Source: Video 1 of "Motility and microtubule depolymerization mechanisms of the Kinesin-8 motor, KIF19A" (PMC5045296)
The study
The authors examine the structure and in vitro activities of the KIF19A motor domain, using purified proteins, mutants, crystallography and cryo-electron microscopy.

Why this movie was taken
It is part of the first tests of a monomeric construct, KIF19A-353 (353WT, wild-type sequence), which has the motor domain and neck-linker but lacks the neck coiled coil needed for dimerization. This is a cell-free gliding assay: 353WT is fixed to a casein-blocked coverslip through an antibody to its His-tag, and microtubules lie on top. The motor is not visible. Red is tetramethylrhodamine-labelled microtubules made from porcine brain tubulin, taxol-stabilized to limit depolymerization. They are polarity-marked: the strongly labelled (brighter) part marks the minus end, the dimmer part extends towards the plus end. Single panel, TIRF microscopy at 37°C, one frame every 10 s, stated total 15 min (the file has 87 frames, so slightly less at that interval). No clock or scale bar is printed.

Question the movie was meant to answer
Do microtubules move over surface-bound monomeric 353WT and, if so, which end leads?

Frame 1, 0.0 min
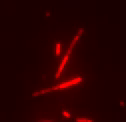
Stationary KIF19A motors are being asked whether they can move microtubules. Each invisible 353WT monomer has one ATP-hydrolysing motor domain and a neck-linker, and is held to the glass by its His-tag. In other kinesins, dimers can walk by alternating two heads; a monomer cannot, but many anchored monomers can share the work, each binding the lattice, pushing briefly and letting go while others keep hold. If they step toward the plus end, as kinesin-8 motors generally do, the microtubule should slide the opposite way, minus end leading. Kinesin-8 proteins, KIF19A included, can also shorten microtubules at their ends, so filament length matters too, although taxol should restrain subunit loss.

At this starting point, two long microtubules lie on the surface with readable polarity: each has a strongly labelled minus-end segment and a long, dimmer extension toward its plus end. Their minus-end segments lie near each other, while their plus ends point in different directions, so minus-end-leading gliding would carry them along different paths, unlike a shared flow or stage drift. The short, uniformly bright pieces are probably seeds or fragments without a visible extension, so their polarity is unreadable. One frame cannot yet show whether the motors are generating movement.

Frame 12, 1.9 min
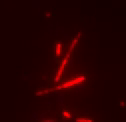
Surface-held 353WT monomers are now pushing microtubules, and the minus end leads. Both polarity-marked filaments have advanced along their own axes toward their strongly labelled ends, in different directions, while the short bright fragment beside them stays put, which argues against stage drift or flow. Since the motors are fixed, minus-end-leading gliding means that each head works toward the plus end.

In each filament the minus tip, the bright-dim boundary and the plus tip shift by similar amounts, so the whole lattice is sliding; loss at one end and growth at the other would have left the boundary in place. Neither filament has clearly shortened.

Gliding is gradual and slow, covering less than a tenth of a filament's length in nearly two minutes. Conventional kinesin-1 would move a microtubule many micrometres in that time. Probably each KIF19A head cycles slowly or stays bound long, so neighbouring monomers hold the filament back as others push.

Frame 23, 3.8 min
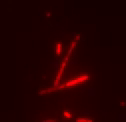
The 353WT monomers keep both microtubules gliding with the minus end leading, so the earlier reading holds. In each filament the boundary between strong and dim labelling and the dim plus-end tail again advance by less than a tenth of its length, with no clear shortening, while the short fragment stays put.

Both filaments keep an even pace through the interval. In the steep one, whose minus end points at its neighbour's dim tail, the tail patch covers about the same distance per minute in the first half as in the second. Its minus tip seems to lag only because the whole strongly labelled front dims, by about 40% between roughly 2 and 3 min, and then brightens again. The neighbour, the fragment and this filament's own tail do not dim in step with it. Since TIRF lights only a thin layer near the glass, the front probably lifted for a minute or so and was then caught by motors ahead, while motors along the tail kept pushing.

By now this minus tip has reached the neighbour's tail, and neither filament has visibly stopped.

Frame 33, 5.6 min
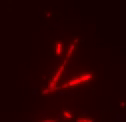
The 353WT monomers keep pushing both microtubules with the minus end leading, but the steep filament's front now meets resistance. Its plus-end tail advances no more slowly than before, while its minus tip stays almost at its neighbour's dim tail until about 4.7 min, then swings sideways toward that neighbour's plus end. The front half turns by roughly ten degrees, with no clear shortening. Probably motors behind kept pushing while the tip was obstructed, so the front gave way sideways rather than the filament stopping. The strongly labelled front also dims by about a fifth to a quarter as it swings, while the stationary fragment does not, which suggests that the front came partly off the glass and was held by few heads.

The neighbour is sliding the opposite way, toward its own minus end, so it is not simply dragging the tip along. Its two tips and bright-dim boundary again advance together by less than a tenth of its length, so the contact has not stopped it. Its tail is faint beside the contact, perhaps lifted from the glass there, although uneven labelling could look the same.

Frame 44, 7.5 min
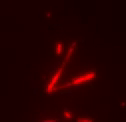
The surface-held 353WT monomers keep both microtubules moving with the minus end leading, and the obstructed filament's front is gliding again. Its strongly labelled tip had stalled at the neighbour's dim tail; now tip, boundary and plus end advance together, by less than a tenth of its length. The leading segment also becomes sharper and brighter early on, probably because motors near the contact have bound it and hold it close to the glass. This supports the earlier guess that the deflected front would follow motors along a new path.

The neighbour continues toward its own minus end at a similar slow pace, drawing its plus-end tail past the contact until the projecting piece merges with the other filament's tip. That disappearance fits sliding, though the overlap hides the exact plus end, so slight shortening cannot be excluded. The faint stretch in its tail travels with the filament, which favours uneven labelling over the lifting suggested earlier.

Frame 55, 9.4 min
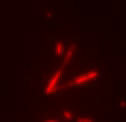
Both microtubules keep gliding slowly with the minus end leading, and the once-obstructed steep filament moves at least as fast as its neighbour. Each covers roughly a twentieth of its length, without an obvious stall or sideways swing, while the short fragment stays put. The steep filament's tail is no faster now than while its tip was held up, so the contact probably deflected the front without much braking the filament as a whole. Its minus tip has edged past the line of the neighbour's tail, which is itself being drawn away toward that filament's own minus end. Motors ahead have probably bound the front and now share the pushing.

The steep filament's tail provides another test of sliding: a brighter patch moves forward with the bright-dim boundary and the two tips, as expected if motors carry an intact lattice. Neither filament clearly shortens. The steep one's plus tip is too faint to exclude a small loss, and the neighbour's plus end is still hard to separate from the crossing tip, so this interval says little about depolymerization.

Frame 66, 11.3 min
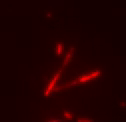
The 353WT monomers keep both microtubules gliding slowly and fairly steadily with the minus end leading, and the two filaments are now coming apart. Each covers roughly a twentieth of its length or slightly more, with no new stall or sideways swing, while the short fragment beside them stays almost in place. In the steep filament, the minus tip, the bright-dim boundary, the tail patch and the faint plus end all advance together; the neighbour's boundary and tail patch follow its own minus tip. Both lattices are therefore still sliding as units.

The neighbour's tail has been drawn back far enough to begin separating from the other filament's flank, so its plus end is becoming readable again. Its reappearance fits gliding without needing subunit loss, although the earlier overlap leaves slight shortening possible. The sharper outlines at the end include the stationary fragment, so they probably reflect focus rather than tighter motor binding.

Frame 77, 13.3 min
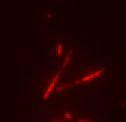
The surface-held 353WT monomers continue to glide both microtubules with the minus end leading, and the filaments have now come apart. Each advances by about a twentieth of its length, while the short fragment stays in place. The neighbour pulls its plus end clear of the steep filament's flank at about 12 min and shows no burst of speed, so its release does not noticeably affect its gliding. The steep filament moves at only about 60% of its pace in the first minutes, although nothing now obstructs its front. Fewer working heads or more holding heads along it could explain that, but the motors are not visible.

With the neighbour's plus end exposed, its length can be checked: a brighter spot near that end, the bright-dim boundary and the minus tip move together, with no clear shortening. This supports sliding as the reason the end vanished and reappeared. The steep filament's tail patch also follows its minus tip; its plus end is dimmer but no closer to the patch, so fading or focus explains this better than subunit loss. Plus-end-directed force therefore persists without the neck coiled coil.

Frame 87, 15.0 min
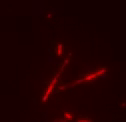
The 353WT monomers are still driving both microtubules with the minus end leading, so enough heads remain active and supplied with ATP to the end. Each filament advances gradually by about a twentieth of its length, and the gap between the neighbour's plus end and the steep filament widens. Neither slows within this last stretch, but the steep one still moves about 30% more slowly than in the first minutes.

In the steep filament the plus-end spot keeps its distance from the tail patch as both follow the minus tip. This supports fading or focus, rather than subunit loss, for its earlier dimming. The neighbour's end spot and boundary also keep moving with its minus tip, so any depolymerizing activity is too weak to see on these taxol-stabilized lattices.

The short fragment has never glided; inactive heads or non-specific attachment probably pin it. The movie's answer is that anchored monomers suffice for plus-end-directed force, so dimerization is not needed. It cannot tell whether one free monomer walks processively, since several probably share each filament.

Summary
KIF19A monomers (353WT), each with a single ATP-hydrolysing head, are held to the glass by their His-tags. Because they cannot travel, the force they generate toward the plus end slides microtubules minus end first. Probably several heads share each filament, some pushing while others keep it from drifting away.

From 0 to 15 min both polarity-marked microtubules slid along their own axes by a little under half their length, in different directions. Tips, bright-dim boundaries and tail patches moved together, and neither filament clearly shortened. The steep filament's labelled front dimmed between about 2 and 3 min, probably lifting from the glass, and brightened again as its minus tip reached the neighbour's tail at about 3.8 min. The tip was then held up there and swung sideways from about 4.7 min, while the tail behind it kept its pace; by 7.5 min the front was gliding along its new direction. Meanwhile the neighbour kept sliding, which drew its plus end past the contact until it came clear at about 12 min. Several short fragments share only a small common drift, far less than the gliding. Both long filaments were still moving at the end.

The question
Yes: microtubules move over surface-bound monomeric 353WT, and the minus end leads. The movie answers this clearly for two filaments. The frames at 0.0 and 3.8 min show each advancing toward its strongly labelled end, and those at 7.5, 11.3 and 15.0 min show this continuing. Divergent directions and nearly fixed fragments exclude drift or flow as the main cause, and the moving boundaries exclude end growth and loss. The heads therefore work toward the plus end without the neck coiled coil. The movie does not show whether a lone monomer is processive, and without a no-motor or no-ATP control it cannot itself prove that the motor supplies the force.

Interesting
1. The steep filament's front turned by roughly ten degrees at the contact without the tail slowing, and the tail then followed the same track. A shallow bend of about 5-7° stayed at nearly the same place on the glass until at least 12 min, while about a fifth of the filament's length slid through it. Motors probably hold the lattice at several points, guiding it along the front's path. Confidence is moderate, from one event. Varying motor density and tracking bends at many crossings would test it.

2. The steep filament advanced roughly a quarter to 30% less in the second half; the neighbour's loss was smaller, about a tenth or so, and less certain. ATP depletion, light damage or motor loss could cause it, though a shared cause such as ATP depletion should slow both alike. Confidence is moderate for the steep filament and low for the neighbour and the cause, because end positions are blurred. Longer recordings with ATP regeneration and less illumination would separate these.

3. Several short fragments never glided while the long filaments did. They may lie on inactive heads or be stuck non-specifically, or may touch too few active motors. Confidence is high that they are immobile but low on the cause. Gliding could be compared across filament lengths and motor densities, with motor-free surfaces to measure non-specific sticking.

